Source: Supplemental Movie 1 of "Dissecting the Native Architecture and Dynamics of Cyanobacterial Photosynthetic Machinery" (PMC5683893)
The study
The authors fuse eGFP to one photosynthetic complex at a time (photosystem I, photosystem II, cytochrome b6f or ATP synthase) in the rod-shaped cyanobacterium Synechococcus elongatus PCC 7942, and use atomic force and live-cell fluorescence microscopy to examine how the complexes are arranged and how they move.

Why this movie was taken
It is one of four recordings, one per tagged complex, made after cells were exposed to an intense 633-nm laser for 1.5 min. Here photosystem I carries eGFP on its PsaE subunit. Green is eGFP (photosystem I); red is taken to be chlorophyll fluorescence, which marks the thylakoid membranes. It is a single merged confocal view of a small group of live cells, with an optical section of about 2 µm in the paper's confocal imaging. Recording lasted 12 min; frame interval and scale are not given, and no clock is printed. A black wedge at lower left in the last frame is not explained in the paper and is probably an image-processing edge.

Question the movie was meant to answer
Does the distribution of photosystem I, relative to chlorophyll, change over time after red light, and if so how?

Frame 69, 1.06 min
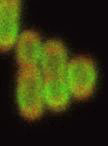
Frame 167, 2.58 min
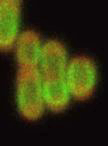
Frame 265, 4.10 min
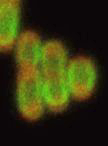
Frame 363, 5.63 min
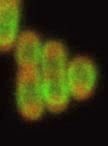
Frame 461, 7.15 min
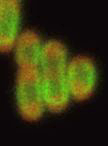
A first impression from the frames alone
An outermost polar cap appears that has chlorophyll-channel signal but little photosystem I. Frames: at the start photosystem I curves almost to the edge of the middle cell's pole. From roughly 1 to 2.6 min a chlorophyll-dominated band lies outside that curve, and it is stronger by 10-11 min. The cell edge moves little, so the photosystem I profile retreats inward while the other signal holds or rises outside it. This is more specific than a changed polar average. Inference: the cap could hold membranes rich in photosystem II, or phycobilisomes uncoupled by strong light, which fluoresce brightly and can leak into this channel. A different focus for the two wavelengths is the plain alternative. The band's sharp inner border partly follows compression blocks.

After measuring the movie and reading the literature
Photosystem I retreats from a cell's end
After intense red light, tagged photosystem I pulls back from the end of two of the four cyanobacterial cells in view while the red chlorophyll-type signal stays at the edge, a change that the source paper already marks and plots for one of these ends.

At the named pole, photosystem I does pull back from the cell's end while chlorophyll-type fluorescence stays. The gap between the red and green edges widens from 1.6 to 3.4 px (relative threshold) or 4.5 px (fixed), and the green edge moves in by 1.5 or 2.4 px while red moves out slightly. Counted over the movie, this happens at 2 of 7 poles, the middle cell's free pole and the fourth cell's end. At the right cell's lower pole the gap grows mainly because red moves out; its upper rim was already there and does not clearly grow. The remaining three show both colours moving together or little change.

Several measurements count against a simple reading. Sides of three cells move outward in green by 0.15-0.8 px, which suits PSI sliding from pole to side, or a change of section, as well as inward bending. The speed depends on how the edge is defined. ATP synthase after red light opens a similar gap at 2 of 3 poles and cytochrome b6f at 1 of 3, so the change is not shown to be specific to PSI. PSII after red light does not (0 of 1), nor does PSI before red light at the one usable pole. There is one movie per strain and condition, so neither specificity nor a causal role of red light is established.

Registration across the field, saturation and repeated frames are not the cause. Blurring the first green image does not reproduce the retreat. A different optical section at the two wavelengths through a curved pole remains possible and needs a z-stack, which does not exist here.

The source paper already reports this. The text says PSI-eGFP moved toward the cytosol in contrast to chlorophyll. Figure 8A points an arrowhead at this very pole, and Figure 8B plots its two edges parting. The authors suggest that PSI-rich inner layers bend inward. Lifetime imaging in this species independently finds PSI enriched in inner thylakoid. What the red rim contains is untested: PSII-rich outer membrane is the paper's implied answer and uncoupled phycobilisomes are an unexcluded addition, since detection at 670-720 nm does not separate them (inference). Supplemental Figures 8 and 9 could only be read as legends.

The observation is real but is the paper's own result. What remains new is a caution: it is uneven between poles and partly shared with other complexes.

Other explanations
1. Focus drift or cell tilt combined with different focal planes for the two colours: about 0.25. For: unequal poles, one 2 µm section, one focal plane, lateral green edges and some red edges also move, similar gaps in two other strains. Against: plain blur does not reproduce the retreat and sharpness holds. Blur does not test a different section through a curved pole, so this stays open.
2. Phycobilisomes uncoupled by strong light raising red at the rim: about 0.2 as a contributor. For: red in the edge strip rises 58 to 69 and whole-cell red rises about 5-8%. Against: it cannot move the green edge. No spectra.
3. GFP bleaching or quenching, local to the pole: about 0.15. For: whole-cell green falls about 4% in the middle cell and 9% in the fourth, and a fixed threshold exaggerates retreat. Against: the relative threshold still gives 1.5 px at the main pole.
4. Lateral movement of PSI along the membrane from pole to side, with no inward bending: about 0.3 as the form of the redistribution, within the main account. For: lateral green edges move outward and side strips brighten (right cell 68 to 75, fourth cell 77 to 90).
5. Compression: under 0.05 as the whole cause; it can sharpen one border.

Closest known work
PMC5683893 (opened; the source): same movie, same pole, same observation, plotted in Figure 8B. Left as new: only that 5 of 7 poles do not show it by green retreat, and that similar openings occur at some ATP synthase and cytochrome b6f poles.
PMC8154081 (opened, passages; nearest independent paper): lifetime imaging of Synechococcus elongatus, PSI enriched in inner thylakoid and PSII decreasing inward, disconnected phycobilisomes in most State II cells. Same: radial PSI/PSII heterogeneity. Differs: untagged, state transitions, no intense red light and no moving edge.
PMC7693714 (listing only, not opened): microdomains with different PSI, PSII and phycobilisome ratios in Synechocystis, long-term light changes.
PMC4726155 (listing only, not opened): thylakoid undulation in living cyanobacteria.

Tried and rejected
Rejected: whole-frame misregistration (at most 0.06 px change); saturation; repeated frames; simple blur of the green channel; an effect at all poles (2 of 7).
Withdrawn from my first version: that lateral green and red edges hold still (they move); that the retreat is nearly complete in 1-2 min (threshold-dependent); that ATP synthase and cytochrome b6f change only slightly (one ATP synthase pole opens by 2.1 px).
Failed measurements: PSI-before lower pole, PSII-before lower pole, cytochrome b6f left-top pole gave no usable edge in a check (neighbours or frame edge), although a check with shorter averages gave PSI-before lower pole -0.1 to 0.2 px. PSII-after right pole failed in a check. Pixel scale is unknown and differs between movies, so widths in px are not comparable in micrometres.

